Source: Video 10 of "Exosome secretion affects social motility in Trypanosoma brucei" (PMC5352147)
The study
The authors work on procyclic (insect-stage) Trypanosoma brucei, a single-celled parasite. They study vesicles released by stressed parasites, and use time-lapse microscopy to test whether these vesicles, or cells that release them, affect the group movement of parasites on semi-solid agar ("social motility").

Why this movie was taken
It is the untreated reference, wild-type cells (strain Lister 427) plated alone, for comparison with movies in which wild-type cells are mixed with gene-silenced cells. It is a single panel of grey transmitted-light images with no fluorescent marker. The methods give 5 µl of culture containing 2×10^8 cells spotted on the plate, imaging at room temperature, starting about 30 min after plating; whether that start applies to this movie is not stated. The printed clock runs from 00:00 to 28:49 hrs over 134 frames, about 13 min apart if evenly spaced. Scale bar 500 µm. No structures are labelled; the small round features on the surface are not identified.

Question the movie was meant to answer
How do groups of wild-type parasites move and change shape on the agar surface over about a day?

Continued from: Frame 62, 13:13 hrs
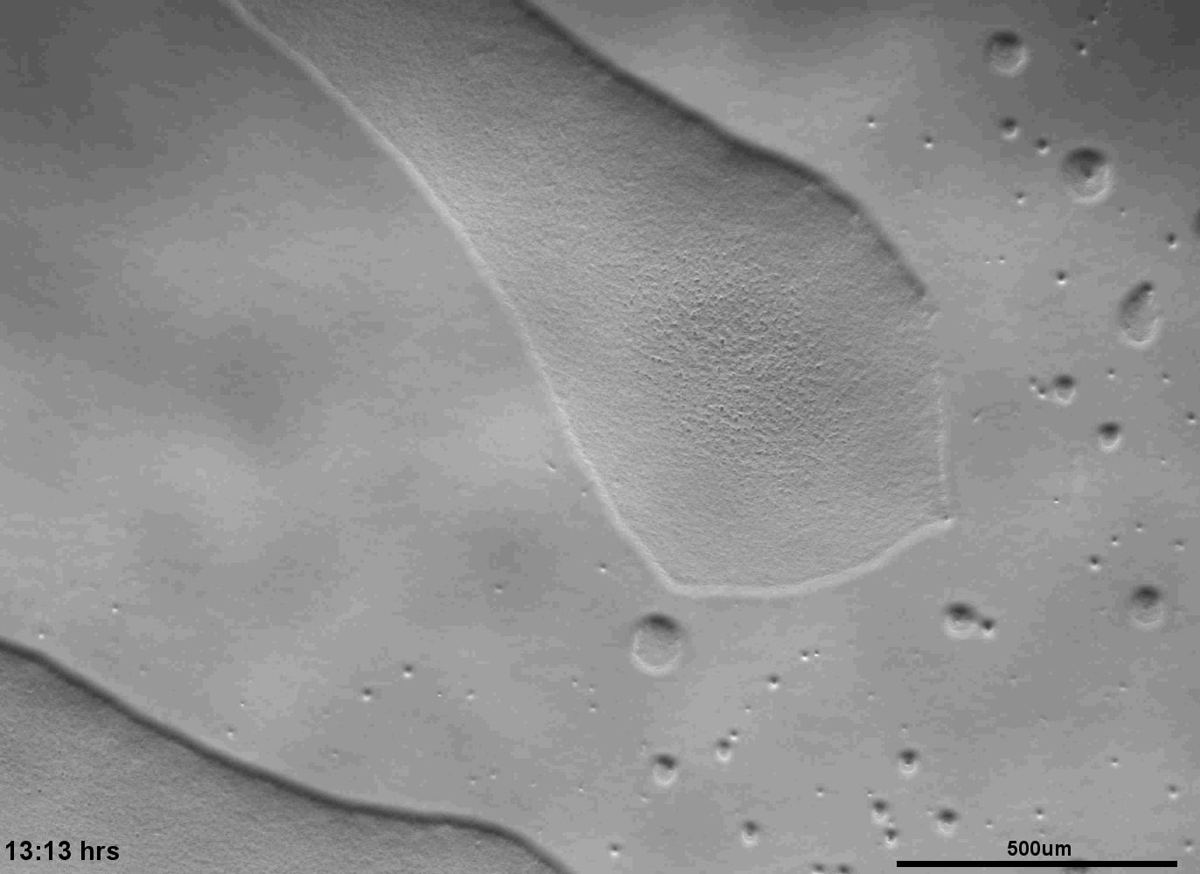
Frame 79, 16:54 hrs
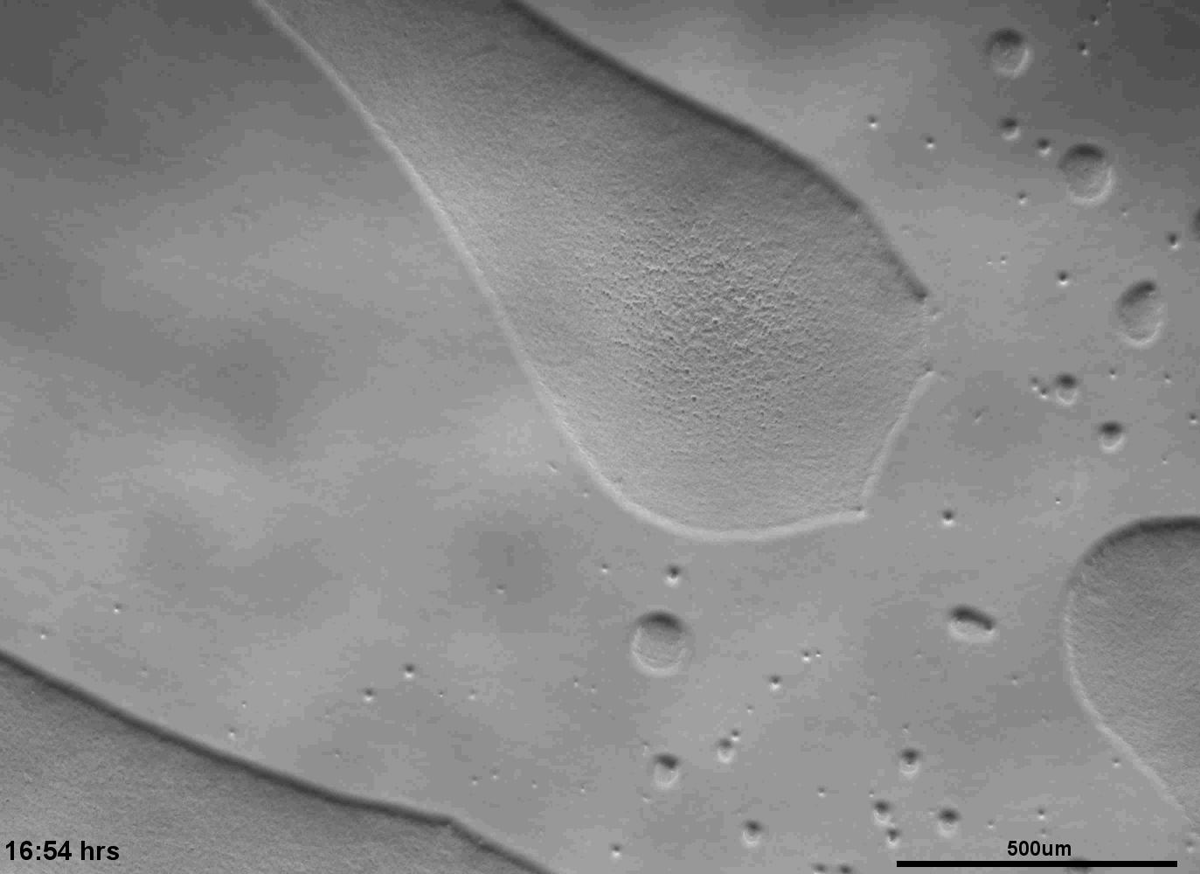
Parasites now enter from the side beyond the larger community's rear, as a separate group or as an arm of one seen earlier. First visible at 14:31, their rounded front absorbs surface drops as it wets fresh agar. It covers roughly 2 µm per minute until 16:15, then slows to about half that. This could be early avoidance of the larger group, still over 300 µm away, or fading of a boost from drop fluid. The newcomers head roughly the way the larger group's rear is withdrawing, so a shared cue or fluid drift remains possible.

The larger community frees one rear corner between 13:26 and 13:39, jumping about 130 µm, and another between 16:41 and 16:54, receding nearly 100 µm into a rounded end. Each release leaves a bead, probably pinched-off fluid; the drop shed at 13:00 fuses with the bead beside it by 13:26, so these at least are liquid. The second release frees the corner farther from the newcomers, so surface tension explains it without repulsion. Coarse grain shifts forward with the body, perhaps as cells redistribute.

The smaller group's bulge retreats by about 40 µm, mostly before 14:05, so the renewed wetting noted earlier was transient.

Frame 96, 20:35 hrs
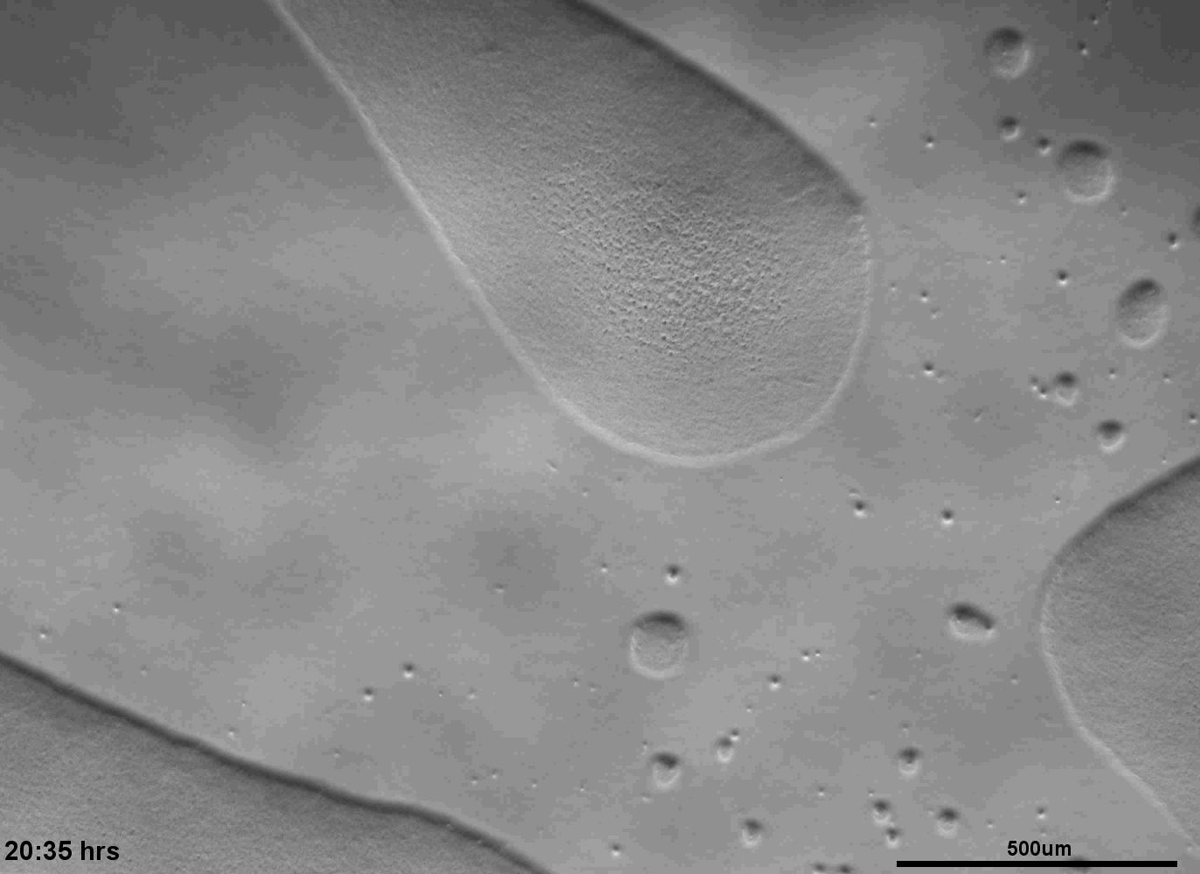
The larger community loses its remaining older rear anchors one after another, and surface tension rounds its parasites and fluid into a nearly smooth end. The lower corner lets go by 17:33, then two neighbouring anchors follow, between 19:04 and 19:17 and between 19:17 and 19:30. The rear recedes about 120–160 µm overall. By 20:35 it has caught on a fresh anchor toward its far flank, so the stick-slip cycle continues. That flank, meanwhile, bulges outward by 20–50 µm, so cells and fluid are being redistributed forward. The surface features, if liquid, do not visibly shrink either, which argues against drying as the main cause. The coarse grain travels with the body, favouring clustered cells or liquid-surface texture over a mark in the agar.

The newcomers' tip pushes out about 30 µm by 17:07, then pulls back by about as much by 18:00 while their shoulder advances, so fluid and cells are probably being shifted within the group. The tip stalls until 19:56, then moves about 50 µm by 20:35. That restart follows the larger group's withdrawal, with the gap now near 500 µm. Easing avoidance would fit, but so would a pinned edge finally slipping.

The smaller group's flank is nearly still; only its kink softens.

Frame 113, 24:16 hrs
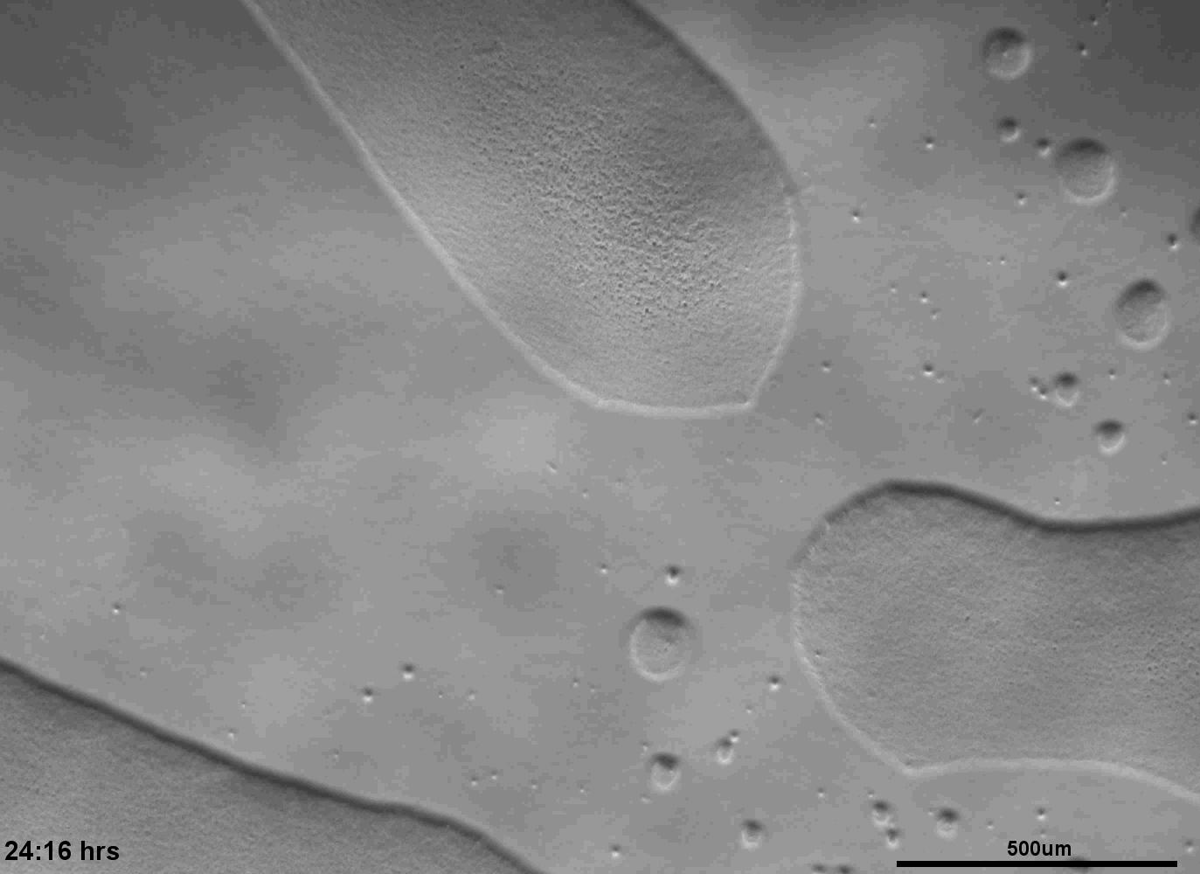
The newcomers are the most mobile group now, extending as a tongue while the larger community continues to withdraw. Their tip covers about 440 µm. It moves about 65 µm by 20:48, touches a surface drop, and jumps roughly 100 µm as the two fuse by 21:01, so that burst is coalescence rather than swimming. It then pauses, advances again from 21:14, almost stalls between 21:53 and 22:32, and resumes at about 2 µm per minute. Behind the rounded tip, both flanks draw inward, so surface tension and the cells' advance are probably moving parasites and fluid forward from the wider base.

By 23:37 the flank facing the larger group has also captured two drops, bulging toward it before rounding off. The gap halves to roughly 240 µm, which weakens my earlier suggestion of avoidance beyond 300 µm. The tip slows below 1 µm per minute at the end, so avoidance at shorter range remains possible.

The larger community's rear corner holds until 22:32, then releases by 22:45, leaving a bead. Its rear recedes about 90–130 µm while both forward flanks bulge outward by about 10–30 µm, further evidence for redistribution. The smaller group retreats only slightly.

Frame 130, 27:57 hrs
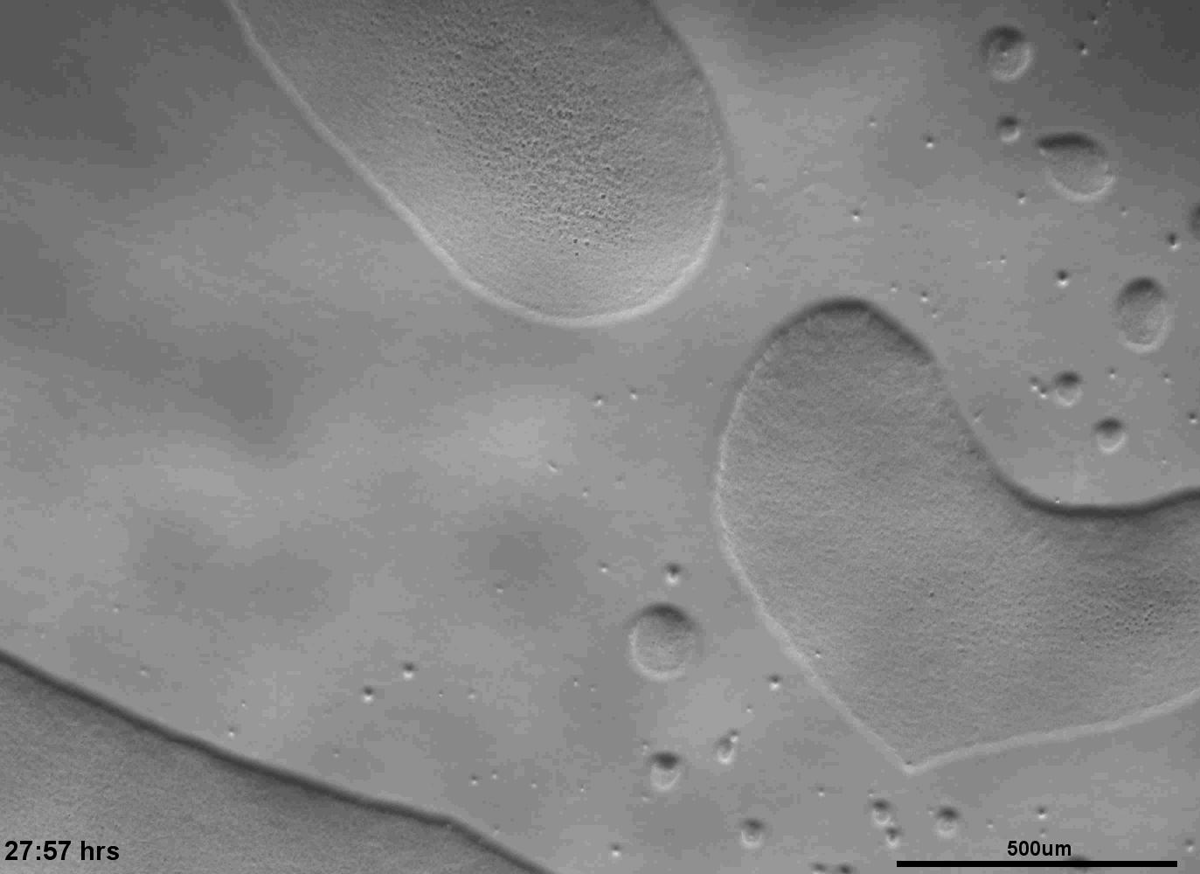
The newcomers turn and extend a new lobe alongside the withdrawing larger community. Their tip first surges about 100 µm sideways across its rear between 25:34 and 26:00. That side then stalls and pulls back slightly, while the front facing the larger group advances about 250 µm by 27:57, near 2 µm per minute. Their rear corner stays pinned and the adjoining flank retracts by up to about 170 µm, so cells and fluid are probably moving from base to lobe.

The larger community's corner releases between 25:08 and 25:21 and leaves a bead. Its rear recedes about 160–230 µm overall, the flank nearest the newcomers draws in, and the far flank bulges outward by roughly 30 µm.

The newcomers later engulf that bead, so the vacated spot is not lastingly repellent. Yet the groups stay roughly 160–240 µm apart, the lobe advancing as the neighbour retreats. Short-range avoidance could hold this spacing, but pinning and fluid flow could produce it by coincidence. The smaller group barely moves.

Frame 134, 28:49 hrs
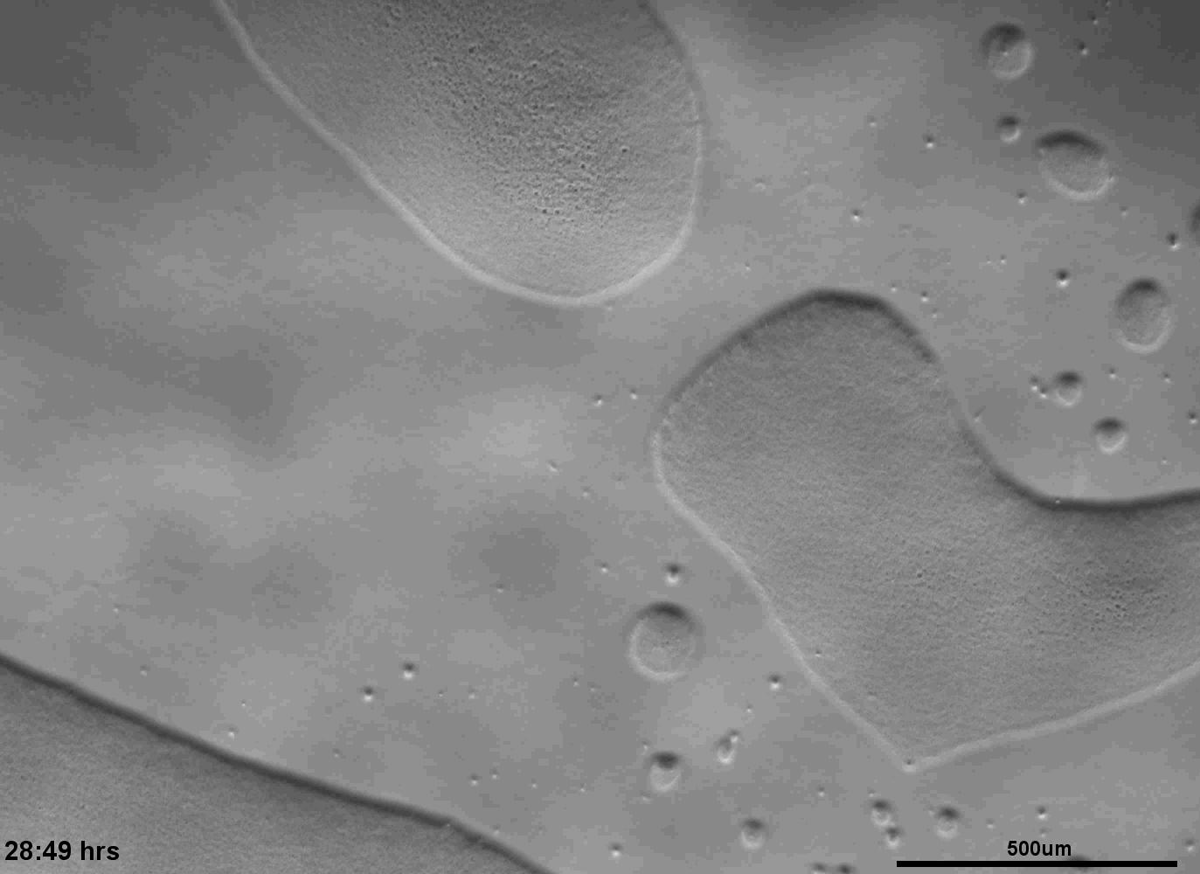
The newcomers turn again, and their front now spreads past the larger community's rear instead of closing on it. The tip facing that group creeps forward about 40 µm and sharpens to a point by 28:23, then pulls back roughly 20 µm and flattens. From then on, the side of the lobe advances nearly 100 µm onto bare agar, at 3–4 µm per minute. Cells and fluid probably rerouted there once that margin came unpinned. The rear corner stays pinned while its outer flank draws in, so the base probably still feeds the lobe.

The larger community withdraws another 40 µm or so, and the gap remains roughly 170–200 µm. Deflection at this spacing fits short-range avoidance better than earlier intervals did, but local pinning could also steer the lobe. The smaller group is still.

Over about 29 hours, then, these untreated groups remain cohesive and mobile, advancing as rounded lobes, shedding anchors behind and never merging in view.

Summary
Procyclic trypanosomes swim within shared fluid pools on the agar, so a group moves only as fast as cells and fluid wet new surface at the front and release it behind. From 00:00 to 03:54, two main groups advanced cohesively at about 1–2.5 µm per minute, and their leading tips left view; the margin of a third withdrew from the field by 03:28. Their rear margins then moved by stick-slip: fluid stretched between surface anchors, turned concave and recoiled 50–230 µm on release, probably by surface tension. At some anchors the group visibly necked and left a drop behind (05:51, 13:00). The larger group freed its stretched tail in steps (by 06:04, then by 10:24) and kept catching and shedding anchors until at least 25:21, its visible area falling from about 1.15 to 0.3 mm². The smaller group mostly withdrew, then was nearly still after about 17:00. From 14:31, another group, or an arm of an earlier one, entered behind the larger group. It absorbed surface drops, extended a tongue, and turned twice, spreading past its neighbour by 28:49. Swimming probably drives the advance, but fluid drift was not excluded.

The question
Wild-type parasites travel as cohesive groups with smooth, rounded fronts at roughly 1–4 µm per minute, with stalls and brief faster jumps when a front fuses with a drop. They change shape by drawing out necks and corners, releasing them, and redirecting lobes. The frames at 00:00, 05:25, 09:32 and 20:35 show the larger group stretching, narrowing and rounding; 20:35 to 28:49 shows the newcomers advancing and turning. No merging of communities is seen. The pace is similar to that in the study's other wild-type movie, where one rounded front advances about 1.6 µm per minute over 5 hours, and to the 2.3 µm per minute reported elsewhere (PMC2813273).

The movie answers the question partly. Edge movement and shape are clear, but fronts leave view, single cells are unresolved, and active migration is not separated from fluid flow or tilt. Avoidance is suggested only late, by one encounter. Any effect of stressed neighbours needs the mixed-cell movies.

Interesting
1. Several surface drops enlarge: one beside the larger group grows from roughly 80 µm across at 00:00 to about 120 µm at 28:49. They may draw water from agar, condense vapour or contain multiplying parasites. The groups shed drops themselves, so stranded parasites are plausible in some. Growth is fairly certain, its cause unknown. Cell-free agar controls, higher magnification and fluorescent cells would distinguish these.

2. Coarse grain travels with the larger group and strengthens late, and similar grain appears in the newcomers by 28:49. It could be clustered or dividing cells, or surface texture. In a mixed-cell movie of the study, labelled silenced cells gather toward the centre of a compact group, so a denser centre is plausible here. I am confident that the grain moves with the group, but not of its identity. Sparse fluorescent labelling and confocal imaging could test this.

3. The newcomers' lobe stays about 160–240 µm from the larger group from roughly 24:16 and finally deflects, although it engulfs a bead left by that group. Other work also finds opposing projections halted or deflected (PMC7987620), though avoidance of non-motile groups has been reported at 0.5–1 cm (PMC2813273), far beyond this spacing. This could mean a short-lived diffusible repellent rather than a lasting mark, though pinning could also explain it. Confidence is low; replicates with pH imaging, or with cAMP-signalling mutants, would help.

